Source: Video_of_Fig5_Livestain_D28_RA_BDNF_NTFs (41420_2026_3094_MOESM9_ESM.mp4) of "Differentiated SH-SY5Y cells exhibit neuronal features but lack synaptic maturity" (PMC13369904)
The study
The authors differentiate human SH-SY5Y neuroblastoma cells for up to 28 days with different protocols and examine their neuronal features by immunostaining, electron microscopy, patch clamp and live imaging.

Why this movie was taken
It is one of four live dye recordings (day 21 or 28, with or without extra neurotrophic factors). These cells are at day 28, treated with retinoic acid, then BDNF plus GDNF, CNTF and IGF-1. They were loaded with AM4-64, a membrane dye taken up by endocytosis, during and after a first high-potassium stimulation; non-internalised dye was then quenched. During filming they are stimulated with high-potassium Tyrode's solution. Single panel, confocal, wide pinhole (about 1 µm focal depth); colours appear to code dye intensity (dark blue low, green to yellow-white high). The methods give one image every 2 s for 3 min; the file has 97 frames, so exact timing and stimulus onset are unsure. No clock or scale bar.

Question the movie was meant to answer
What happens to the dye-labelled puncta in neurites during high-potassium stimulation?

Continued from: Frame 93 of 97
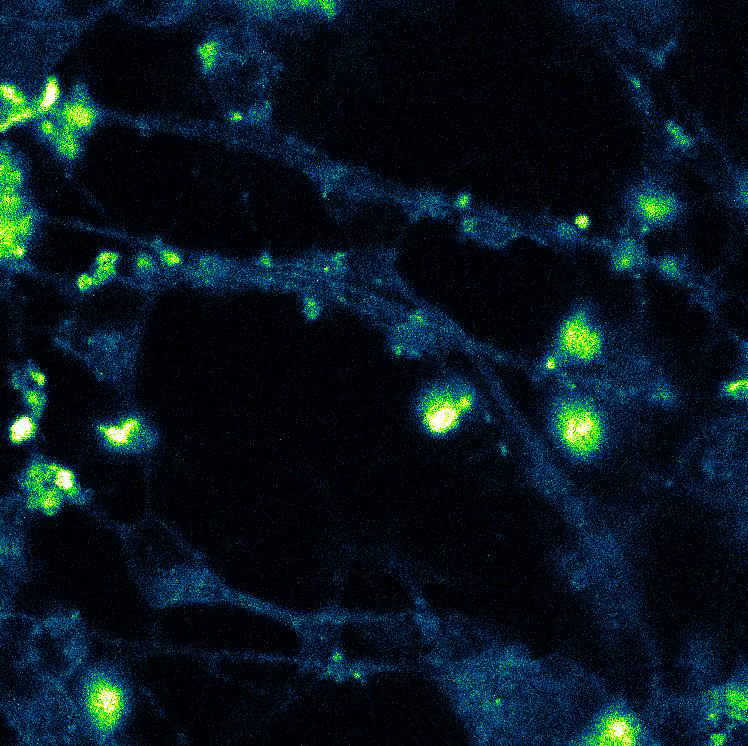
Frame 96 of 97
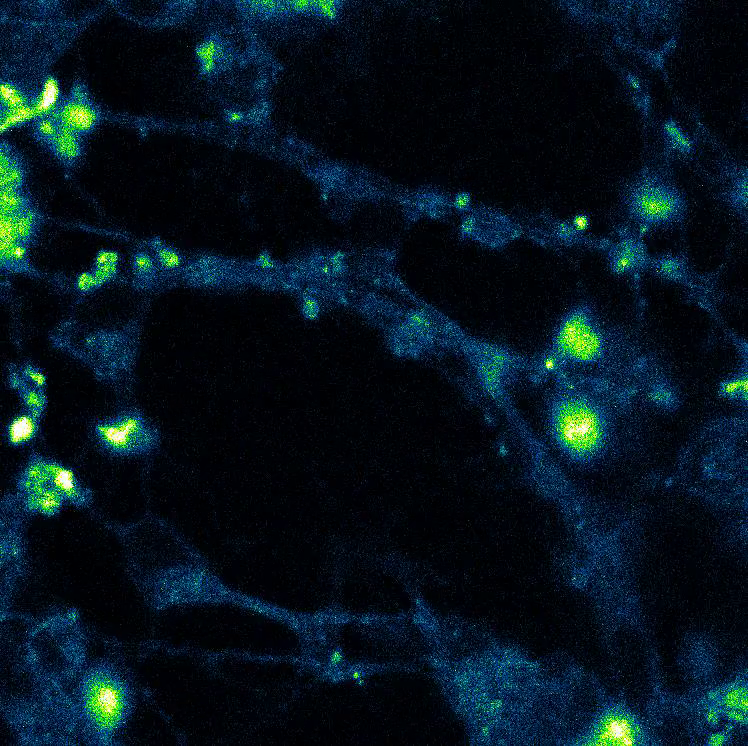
The neurites end the recording with most of their AM4-64 still in fixed stores, and no group of varicosities empties together. The compact upper punctum and the one touching the round bodies stay bright despite slight dimming. The candidate releasing varicosity stays clearly dimmer than the flanking punctum, although it was the brighter of the two at the start. Its loss is therefore lasting, but that still does not separate release from an organelle that left focus.

The loaded body with the bud is gone by frame 94, and in that same step a triangular glow appears where the middle bundle forks, and stays. Neurites could hardly grow or fill this in about 2 s. The gain at the fork is a rounded patch, much like the glow that the swelling's outer half has lost. The body has probably come to rest over the fork, just out of focus, though a displaced neurite junction remains possible.

Retained dye suits endolysosomes or non-fusing vesicles, but with potassium onset unknown, the movie cannot exclude a small or unstimulated releasable pool.

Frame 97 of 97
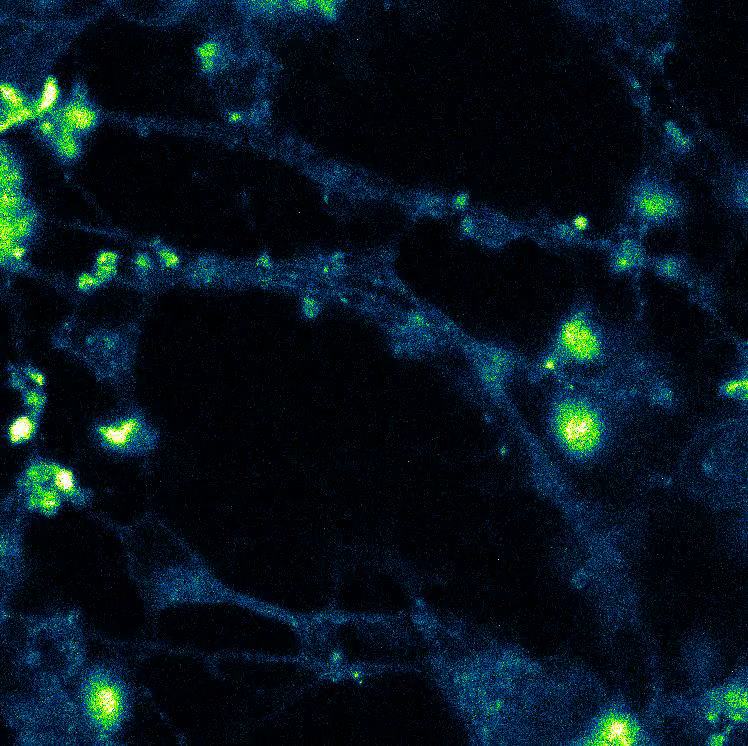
The neurites did not visibly change their AM4-64 stores in this last step, about 2 s at the stated rate. The compact upper punctum, the vertical pair by its swelling, the middle-bundle chain and the lower neurite pair all hold their places. The punctum touching the round bodies looks slightly softer, but within its usual frame-to-frame variation. The triangular glow at the fork also persists, a little more diffuse, as expected if the dye-heavy body now rests there out of focus; an attached junction is not excluded.

The recording therefore ends with dye retained and no coordinated destaining. If potassium did reach and depolarise these cells, most visible puncta are probably endolysosomes or vesicles that cannot fuse readily. A small releasable pool could still be hidden by focus shifts. Separating these would need a marked stimulus onset, a calcium signal and a vesicle marker such as synaptophysin.

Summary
SH-SY5Y neurites trapped AM4-64 by endocytosis during an earlier depolarisation. A second high-potassium stimulus should open calcium channels and make releasable vesicles fuse and lose dye, while endolysosomes should mostly keep it. The movie shows mainly retention. At the stated 2 s per frame, stores fade slowly and unevenly, with a shared dip of shafts and chain at frames 20-24 that suggests focus or haze. A jolt at frame 26 (about 50 s) may mark solution addition, but no burst of loss follows. One varicosity on the middle bundle drops over frames 31-36 and does not recover; it also fell at frames 22-25, before the jolt. One small organelle runs, pauses and runs again along a thin neurite between frames 30 and 70. Nearly all stores dim at frame 92 (about 182 s) and recover one frame later, so that was focus. A dye-heavy body, probably a dying cell loosely held on the middle bundle, swings into view at frames 87 and 91-93. At the end most puncta remain bright and anchored, although several are dimmer than at the start.

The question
Most neurite puncta keep much of their dye and stay in place, and no group of varicosities destains together. The movie answers the question only partly. Among 132 persistent puncta, median contrast was still about 0.9 of its frame 15-24 level near the end, and by frames 37-46 only the candidate varicosity had fallen below half. Focus, leakage or bleaching could explain that case, and frames 87-88 and 92-93 show that focus shifts mimic destaining. The other three recordings show a similar slow decline, so extra neurotrophic factors bring no obvious burst. They too are disturbed late (frame 68 of 81, 89 of 99, 92-94 of 99), and none has a comparable shear at an early frame. The frame 26 jolt is therefore an unsafe onset marker, and retention cannot be assigned to non-releasable stores.

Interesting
1. Some puncta keep a rim and dim centre for most of the recording, clearest beside the upper swelling and beside the thin upper neurite. They could be late endosomes, vacuoles or blebs, all much larger than synaptic vesicles. Confidence in the rim is fairly high, in identity low. LAMP1 or Rab7 reporters, or correlative electron microscopy, would test this.

2. One dye-loaded punctum travels in runs with a pause of about 30 s, while most others stay put. Motor-driven transport of an endosome or lysosome is likely, so endocytic traffic works in at least one neurite, and the fixed stores may be docked or too large to move. Confidence in the movement is high, in the cargo moderate. Tracking with LysoTracker and a microtubule marker, before and after stimulation, would help.

3. The outer half of the middle-bundle swelling dims whenever the dye-heavy body is seen beside it, and a rounded glow appears over the fork when the body vanishes at frame 94. Part of the swelling was probably this body's out-of-focus glow, not neurite membrane. Confidence is moderate; a displaced junction is possible. Z-stacks with a dead-cell dye would separate these.

